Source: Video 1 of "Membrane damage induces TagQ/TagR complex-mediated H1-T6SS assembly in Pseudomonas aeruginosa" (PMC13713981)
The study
The authors ask how Pseudomonas aeruginosa links membrane damage to its anti-bacterial type VI secretion system (H1-T6SS), a contractile weapon. They put tags on the chromosomal genes of sensor proteins (TagQ, TagR, TagT) and the kinase PpkA for biochemistry.

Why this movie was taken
To check the tagged strains in live cells. All lack retS, which raises H1-T6SS expression, and carry the sheath protein TssB1 fused to mNeonGreen (green, the only channel). Cells lie on agarose pads. Clips play one after another, numbered top left: (1) TagR-FLAG, untreated; (2) TagR-FLAG with 20 µg/ml polymyxin B, a membrane-damaging peptide; (3) TagQ-FLAG, untreated; (4) TagQ-FLAG with polymyxin B; (5) TagT-FLAG; (6) PpkA-FLAG; (7) caption cut off, possibly TagT-TurboID (unsure), treatment not known. Different clips show different fields. Frames are probably 3 s apart, as in the companion videos (not confirmed here). Brightness may not be comparable between clips. Scale bar 2 µm.

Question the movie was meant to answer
What does the TssB1 signal do over time in each tagged strain, and does it differ with and without polymyxin B?

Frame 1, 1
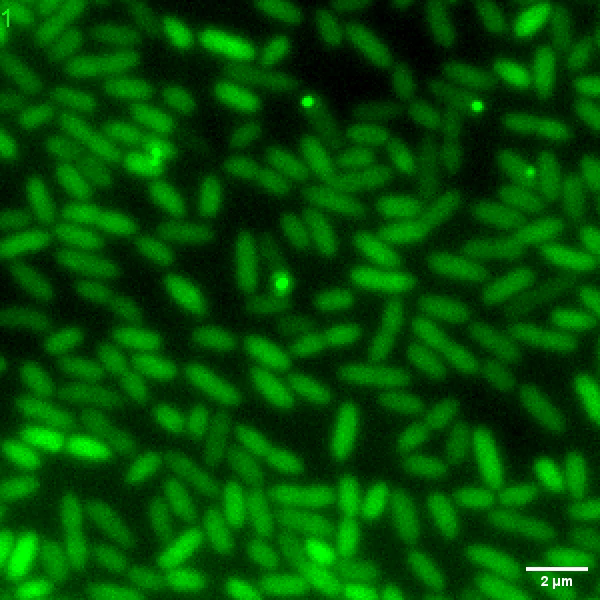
Pseudomonas aeruginosa builds the H1-T6SS as a spring-loaded spear: from a baseplate docked on a membrane-spanning complex, TssB1 and TssC1 polymerise into a sheath around an Hcp tube. Contraction drives the tube and its toxins outward, and the ATPase ClpV1 then dismantles the spent sheath and returns its subunits to the cytoplasm. From other work, TagQ (outer-membrane lipoprotein), TagR (periplasm) and TagS/TagT (inner-membrane transporter-like complex) relay envelope damage to the kinase PpkA, which phosphorylates Fha1 to promote assembly at the site of injury. The movie tests whether tagged versions still support this response, using polymyxin B, which disrupts LPS packing, as the insult.

In this untreated TagR-FLAG field, nearly all cells hold TssB1 as an unassembled pool, its signal filling the rods evenly, with no clear extended sheaths. Cells differ in brightness, probably through differing TssB1 levels, although focus also contributes. A handful carry compact foci, some at the ends of dim cells; these could be short or contracted sheaths, sheaths seen end-on, or stable aggregates in unhealthy cells. One frame cannot separate these: a working sheath should extend, shorten and disperse, whereas an aggregate should persist. Firing, and therefore TagR-FLAG function, remains untested here.

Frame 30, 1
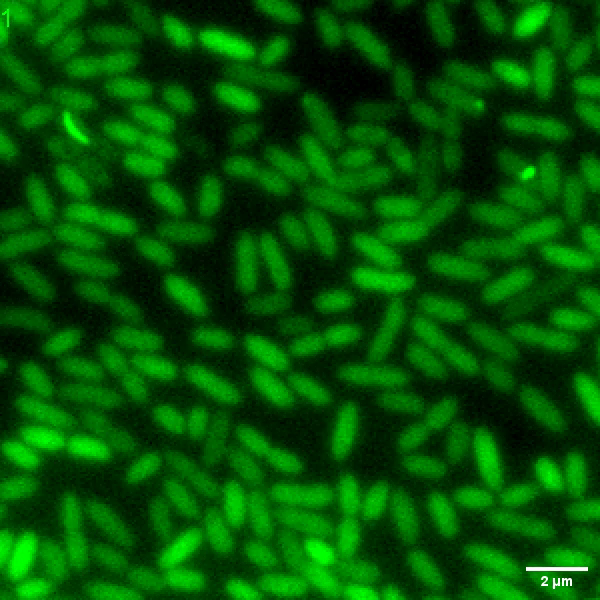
TagR-FLAG cells are building and recycling H1-T6SS sheaths without added polymyxin B, and two touching cells do so against each other, so the tagged strain retains basal assembly and probably some retaliation. In the crowded group at upper left, one cell extends a sheath at its contact with the rod below. The lower rod then assembles its own, end-to-end with the first, as its cytoplasm dims; that sheath becomes compact within one frame, and both shrink while the rods refill, consistent with contraction followed by ClpV1-driven disassembly. This looks like a sister-cell duel, known from other work in ΔretS monocultures (PMC11323562), though the strikes are unseen. Beside them, a third cell later nucleates TssB1 near one end and polymerises it steadily into a curved sheath about 1.2 µm long while its cytoplasm dims, as expected if assembly draws down the soluble pool.

The bright end foci in two dim cells shrink away as their rods refill evenly; a third is nearly gone, while a fourth grows and alternates between elongated and compact. This corrects my earlier suggestion: the fading foci were recyclable assemblies, probably contracted sheaths, not stable aggregates, and those cells were dim largely because their TssB1 was tied up. Polymyxin B sensing through TagR-FLAG remains untested.

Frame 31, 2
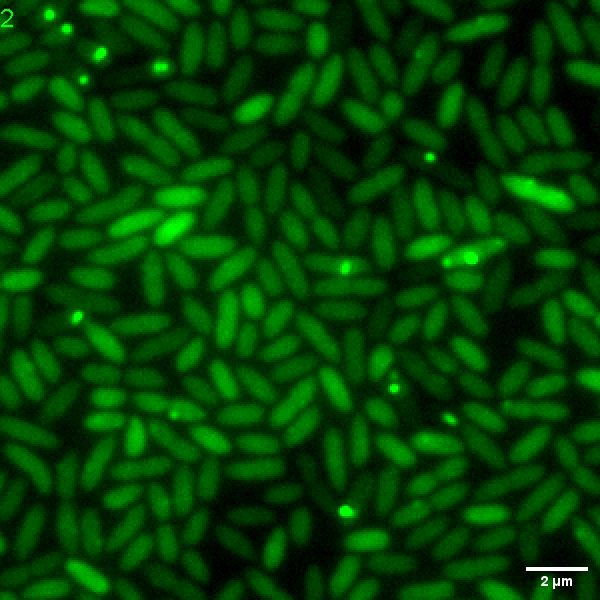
These are different TagR-FLAG cells, now exposed to polymyxin B, and more of them hold TssB1 in assemblies: about a dozen bright foci, against one extended sheath and two foci in the last untreated frame. This fits envelope damage relayed through TagR to PpkA promoting sheath building, but it is a comparison between fields, and the untreated count itself fluctuated.

Most foci are compact and several sit in cells whose cytoplasm is dim, as if much of their TssB1 has been drawn into the structure. They are probably short or contracted sheaths, or sheaths seen end-on. One elongated cell carries at least two, so it may be assembling at more than one site. Five foci lie in neighbouring cells, perhaps from reciprocal firing or uneven drug exposure.

Most cells still hold TssB1 evenly, so they have not lost this pool through gross lysis. Whether the foci extend, contract and disperse, or persist as aggregates in drug-damaged cells, needs later frames.

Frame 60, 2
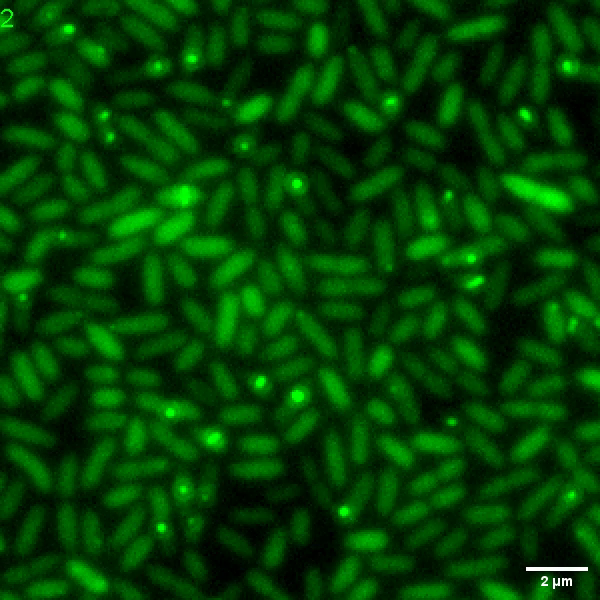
TagR-FLAG cells under polymyxin B are cycling H1-T6SS sheaths, and more cells have joined in: bright assemblies rise from about a dozen to roughly thirty within one field. This answers my earlier question. Most foci are recyclable, since the majority of the first set have shrunk or vanished while their rods refilled with soluble TssB1. One cell completes the cycle here: its cytoplasm empties into a focus at one end, which then shrinks stepwise as the rod brightens evenly, probably ClpV1 recycling a spent sheath. Another cell goes from elongated to compact to elongated to compact, consistent with two rounds of assembly and contraction from much the same place. A few foci persist throughout, so stalled or repeatedly rebuilt sheaths remain possible.

The rise strengthens the case that TagR-FLAG still relays envelope damage, probably as the peptide accumulates. However, new foci often appear in adjacent cells, so sister-cell duelling could amplify the response, and time on the pad is not controlled for.

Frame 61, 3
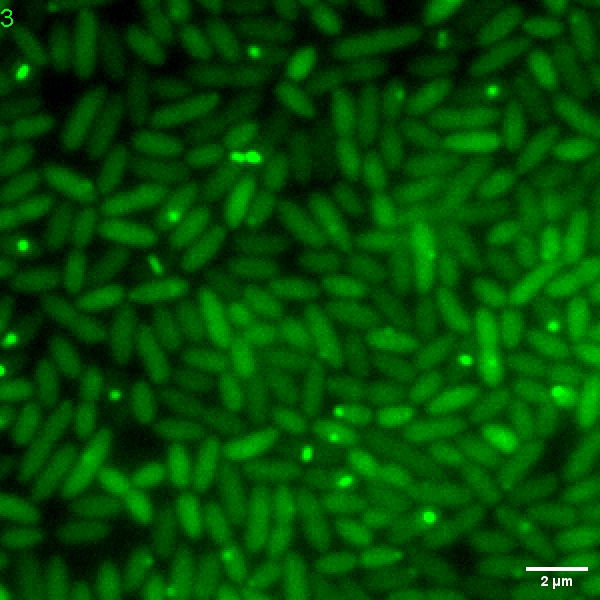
This is a new field of untreated TagQ-FLAG cells, and they already hold many TssB1 assemblies: roughly twenty, mostly compact foci, against a handful in the first untreated TagR-FLAG frame. Sheath building therefore survives the tag on TagQ without added drug. In other work, TagQ recruits TagR at the outer membrane, and cells lacking either form no baseplate foci on contact with competitors (PMC6657622). A tag that crippled TagQ should therefore lower assembly, so this busy field argues against simple loss of function. Handling damage or duelling between sisters could raise the number; a tag that makes the sensor oversensitive is possible but only a guess. This high count without drug also weakens any reading of the TagR-FLAG difference from foci alone.

Several foci sit in rods whose cytoplasm is almost dark, as expected if the structure has drawn in most of the soluble TssB1. One dim cell holds a straight rod about 0.7 µm long, probably a sheath extending or just short of firing. Two bright foci lie nearly touching, perhaps neighbours exchanging strikes or two sites in one cell. Most other cells keep TssB1 evenly spread. Whether these assemblies cycle needs later frames.

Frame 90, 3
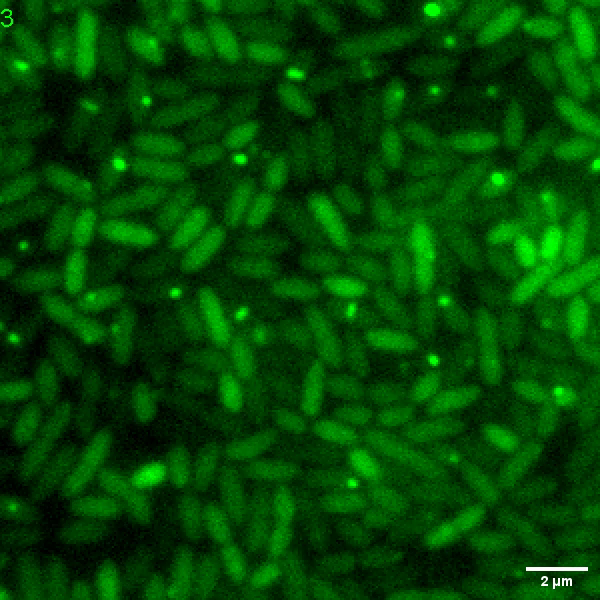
TagQ-FLAG cells are cycling their H1-T6SS sheaths without added drug, so most of the assemblies are working sheaths rather than aggregates. One evenly filled rod right of centre runs the full course within this interval: its TssB1 pool collapses into a bright, slightly elongated structure that becomes compact, then disappears as the rod refills. The refilling argues for subunit recycling, probably by ClpV1, over bleaching or loss. If frames are 3 s apart, this took about 40 s.

The straight 0.7 µm rod noted earlier shortens to a focus and then fades gradually, consistent with fast contraction followed by slower disassembly. The nearly touching pair goes through several rounds: both foci dwindle, the left one rebuilds, lengthens and becomes compact, then the right one puts out a thin new sheath from the same contact before fading and leaving the left alone. Such alternate rebuilding fits neighbours exchanging strikes, although the border between them is not resolved. Another focus, at the end of a still-bright cell toward the right edge, persists throughout, so it may be stalled or rebuilt.

New foci more than replace old ones, taking the total from the low twenties to about 30. That is turnover with a modest net gain, though dimmer, hazier signal makes counting uncertain. TagQ-dependent damage sensing still needs the drug-treated clip.

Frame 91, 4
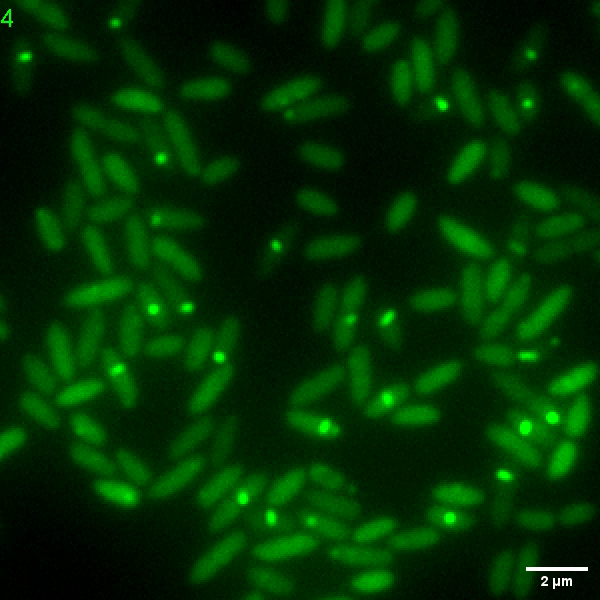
These are new TagQ-FLAG cells, now under polymyxin B, and roughly a quarter of them hold TssB1 in assemblies: about 25 foci among some hundred cells. The untreated TagQ-FLAG field had a similar total spread over many more cells, so the share of cells building sheaths is probably higher here. That would fit TagQ-FLAG still supporting the damage response, but it compares single frames of different fields, and differences in crowding and focus make the counts rough.

Several assembling cells have nearly empty cytoplasm, as if one structure has drawn in most of the soluble pool. Two of these, near the centre, touch no visible neighbour, which makes ongoing sister-cell duelling less likely for them, though earlier contact or unseen dim cells remain possible. One short rod of about 0.7 µm toward the right is probably a sheath extending or already contracted. Most cells keep TssB1 evenly spread, with no sign of gross lysis. Later frames must show whether these foci cycle.

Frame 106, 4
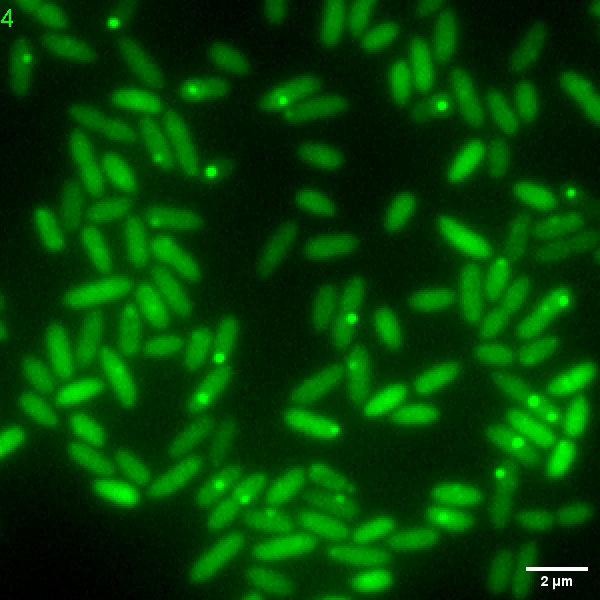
TagQ-FLAG cells under polymyxin B are cycling working sheaths: most earlier foci have gone, including those in the two isolated cells, whose rods have refilled with soluble TssB1. All cells look brighter, probably through display scaling, but these rods went from much dimmer than their neighbours to matching them, so the recycling is real. Loading is quick: one evenly filled cell left of centre emptied into a focus within about 6 s, if frames are 3 s apart.

Near the centre, one cell's assembly lengthens, compacts, lengthens and compacts again, suggesting two rounds from one site. The short rod toward the right dwindled as foci briefly appeared at both ends of its cell, so it was probably already spent or fired early on.

New assemblies outpace losses at first, lifting the total from the high twenties to just over 30, before it falls back to about 25. This is a small, brief rise, unlike the doubling in treated TagR-FLAG. Either the response was already near its peak, or this is largely basal firing; without a matched before-and-after field, the clip cannot separate them. A few persistent foci may be slow to disassemble or repeatedly rebuilt.

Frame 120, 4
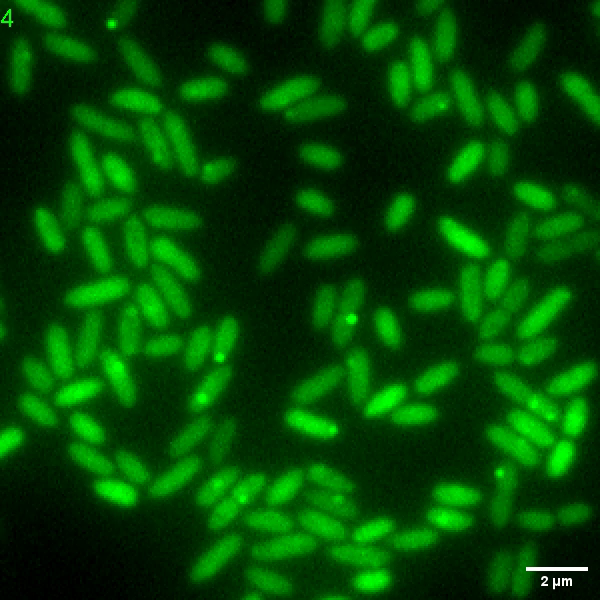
TagQ-FLAG cells under polymyxin B are now dismantling sheaths faster than they build them: assemblies fall from about 25 to roughly a dozen, mostly smaller and dimmer. Rods that were nearly empty around a bright focus, such as the small cell beside the upper-left group and one near the right edge, steadily refill with soluble TssB1 as the focus shrinks. That points to subunit recycling, probably by ClpV1, rather than bleaching. Much of the loss occurs within tens of seconds, if frames are 3 s apart.

Few new assemblies appear; one left-of-centre cell gains a broad, blurred patch, perhaps an out-of-focus sheath rebuilt where it held one before. The brief rise has therefore reversed, and a sustained plateau looks less likely. A waning drug response fits: in other work, agarose-pad imaging of polymyxin-treated cells probably caught only the decline phase (PMC11881912). Declining basal firing or imaging stress could look the same.

One central cell's focus barely changes while its cytoplasm stays relatively dim, so it may be a stalled sheath or an aggregate.

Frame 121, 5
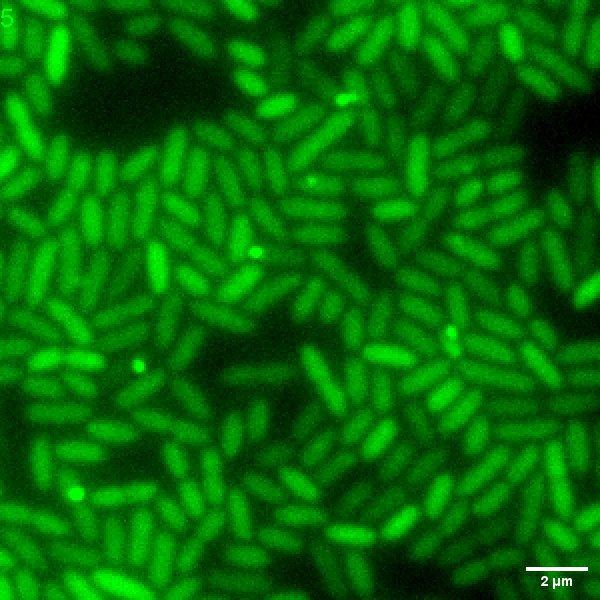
These are new TagT-FLAG cells, imaged without drug, and nearly all hold TssB1 as an evenly spread, unassembled pool: only about six or seven assemblies appear among more than two hundred cells, a much smaller share than in the TagQ-FLAG clips. This is therefore basal activity. In other work TagT is the ATPase of the TagST inner-membrane complex that relays damage toward PpkA, so the tag could dampen signalling, but a quiet moment would look the same.

The crowding is informative: most rods touch neighbours yet hold no assembly, so contact alone is not enough to trigger widespread building, and sister-cell duelling is probably rare here.

Assembly itself survives the tag. One focus left of centre sits in a cell too dim to outline, and another caps a dim rod, as if each has drawn in most of the soluble TssB1. A short, elongated structure near the top may be a sheath extending or contracted. Later frames must show whether these cycle.

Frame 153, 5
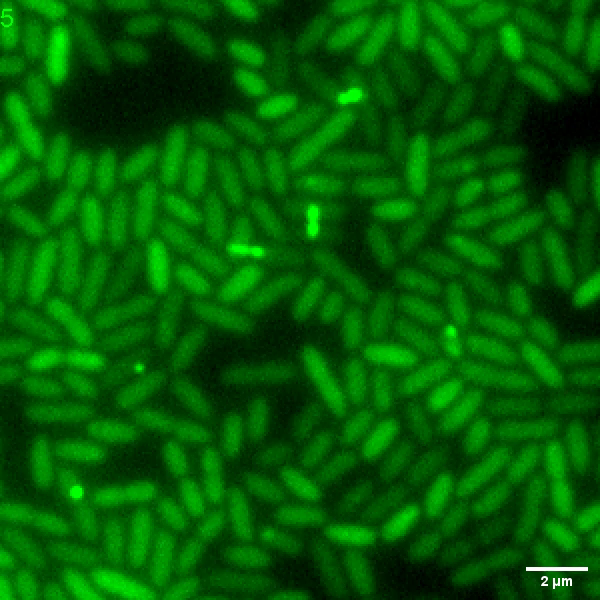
TagT-FLAG cells are building sheaths directly opposite their neighbours' assemblies, so sister-cell duelling is more prominent here than I suggested, although contact alone still leaves most cells idle. In the stack of parallel rods at centre, the middle rod nucleates TssB1 on the side touching the rod below, polymerises it across its full width, and draws it back toward that contact as its cytoplasm empties. This polarity suggests it is firing at the lower rod. About 15 frames after the middle sheath spans the cell (some 45 s at 3 s per frame), the lower rod builds its own sheath from the same contact, end-to-end with the first, while its pool drains. The middle sheath lengthens again at the same time, and both then become compact. The rod above keeps a small, almost unchanging focus in line with them, but assembly began on the side away from it, so it is not clearly the trigger.

Two other long-standing foci acquire partners the same way, one near the top and one left of centre, each beside a newly dimmed rod. Such placement fits strikes that injure the neighbour's envelope and trigger local assembly. In other work this retaliation requires TagT, so TagT-FLAG probably still signals, though the strikes themselves are unresolved.

The focus in the formerly invisible cell shrinks as its rod faintly refills, consistent with recycling; another near the lower left persists.

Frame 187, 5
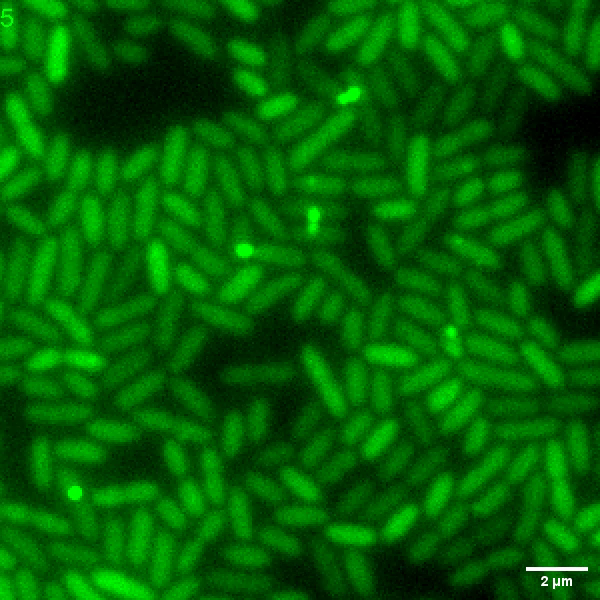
TagT-FLAG cells are now mostly dismantling the sheaths built in the earlier exchanges, and the apparent duels are not spreading to further neighbours. In the pair left of centre, the right-hand assembly shrinks and is gone by the end, while its dim rod refills with soluble TssB1, probably through ClpV1 recycling. Its left-hand partner goes from elongated to compact early on, consistent with contraction, and stays bright. In the central stack, the third rod's assembly dwindles as its cytoplasm faintly recovers, while the second stays loaded.

The small focus in the formerly invisible cell disappears and its rod fills evenly, completing the recovery noted earlier. A faint focus near the bottom also goes.

The paired assemblies near the top and the lower-left focus persist. They may be rebuilt repeatedly or slow to disassemble; continued local injury could sustain rebuilding. With few new sites, activity stays confined to a few contacts, so whether TagT-FLAG relays polymyxin B damage remains untested.

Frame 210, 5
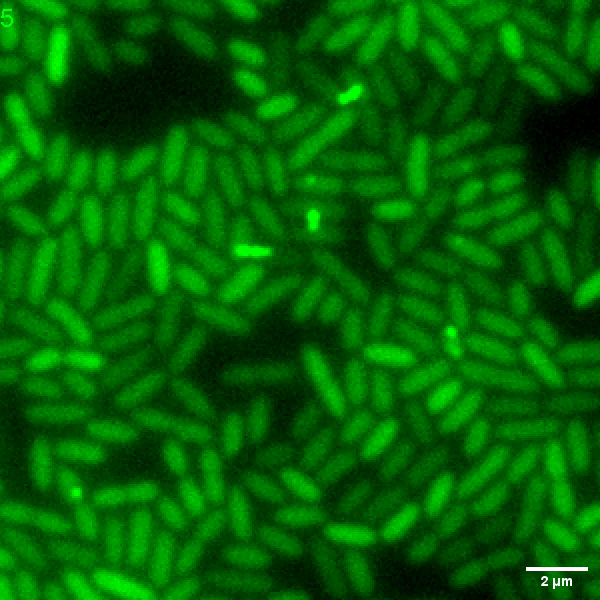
TagT-FLAG cells are re-engaging at existing contacts rather than opening new ones. In the central stack, the lower rod, whose assembly had been dwindling, polymerises a second sheath from the contact across its width within about 20 s if frames are 3 s apart. That sheath then shortens and shrinks while its opposite number stays compact. In the pair left of centre, the right-hand rod had just refilled with soluble TssB1. It too builds again, at the end facing its partner's focus, and the sheath lengthens over some 15 s as the cytoplasm empties. Assembly at the same place fits renewed envelope injury from the partner and local retaliation through TagT-FLAG, but a baseplate left at that site could also be reused. The partner's round focus narrows into a short bar around the same time, and its rod becomes faintly visible, suggesting that some TssB1 is returning to its pool.

The long-lived lower-left focus shrinks to a small spot while its dim rod refills. It was therefore a slowly recycled assembly, without the ongoing rebuilding I suggested. The top pair stays loaded with only small shape changes. Most touching cells remain idle, so contact alone is still insufficient.

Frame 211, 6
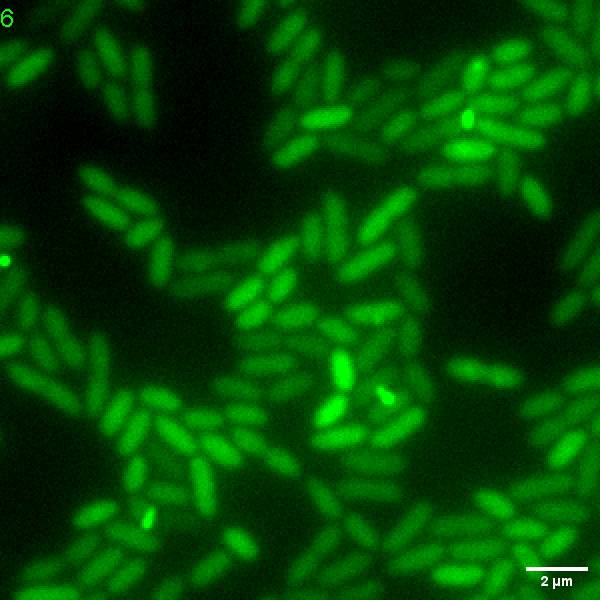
These are new PpkA-FLAG cells, and most keep TssB1 as an evenly spread, unassembled pool: only about four clear assembly sites appear among roughly 150 cells, a share close to the first TagT-FLAG frame. The caption names no drug, so this is probably basal activity. In other work, PpkA is the kinase that turns the Tag-relayed damage signal into Fha1 phosphorylation, and cells lacking it do not assemble in response to damage (PMC11881912). Basal sheath building here is compatible with a working tagged kinase but does not prove it, because occasional assemblies still form without PpkA.

Two structures, one below the centre and one toward the lower left, are about 0.7 µm long. The lower-left one is a short rod in a dim cell, probably a sheath extending or already contracted. The one below the centre has a broad lobe and a thin tail reaching into a dim neighbouring area, so it could be one uneven sheath or two facing assemblies in touching cells. The other two sites are compact. Later frames must show whether these cycle.

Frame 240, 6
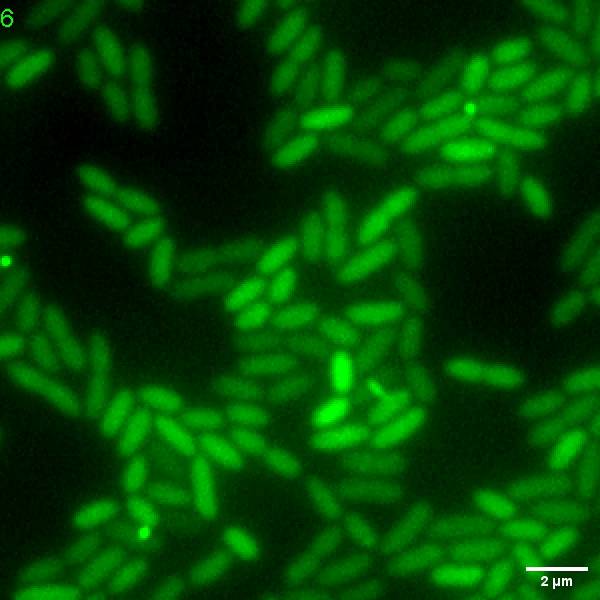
PpkA-FLAG cells are firing repeatedly at their neighbours: three of the four contact sites now look like duels. In the upper-right group, the first cell's assembly alternates between elongated and compact several times. Its rod begins to refill with TssB1, and an elongated sheath springs up just across the contact within about one frame as the adjoining rod empties; the first assembly is gone a frame or two later. The new sheath shortens and dwindles as its own rod starts to refill. Toward the lower left, the rod below starts building while the upper cell's assembly is still present. The upper cell then recovers its pool as the lower one dims around an assembly that goes elongated, compact, elongated and compact, consistent with two firings. Near the centre, the broad lobe and the thin sheath prove to be partners: each lengthens and shortens in turn more than once, then the lower cell clears and refills while a thin remnant stays above, in a separate dim cell.

This order fits a strike injuring the neighbour's envelope and triggering local assembly. In other work, such retaliation needs PpkA, so the tagged kinase probably still signals, though the strikes themselves are unseen. The left-edge focus persists, and most touching cells stay idle.

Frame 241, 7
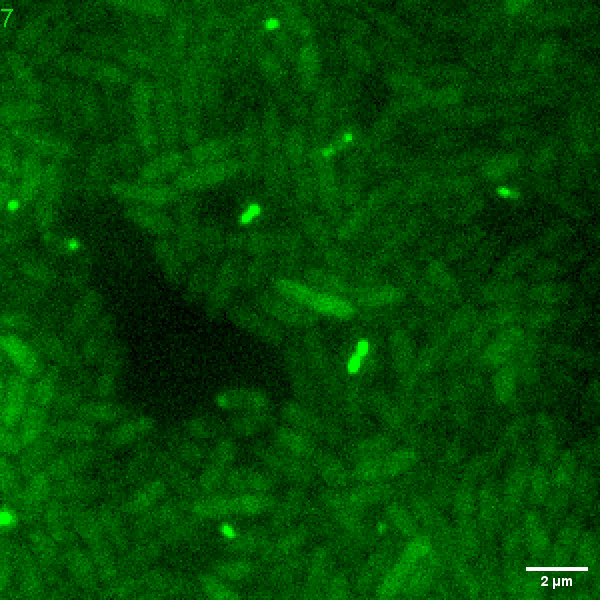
These are new cells, possibly TagT-TurboID, and they still build H1-T6SS sheaths: about nine bright sites stand out in a dense lawn of rods that mostly keep TssB1 as a faint, diffuse pool. If the label is right, fusing TagT to TurboID, a biotin ligase much bulkier than FLAG, does not block assembly. Whether it still relays damage is unknown, since treatment is not stated and assembly can also start without this pathway.

Three sites look double. Near the centre, two lobes lie end-to-end over about 1.1 µm, much like the facing assemblies in TagT-FLAG, and similar structures lie above it. These may be neighbours exchanging strikes, but cell borders are too faint to exclude two assemblies within one cell or a single bent sheath.

The weak cytoplasm could mean less TssB1 or simply different exposure. One rod beside the gap has a dim middle and brighter ends, so it may be damaged. Cycling needs later frames.

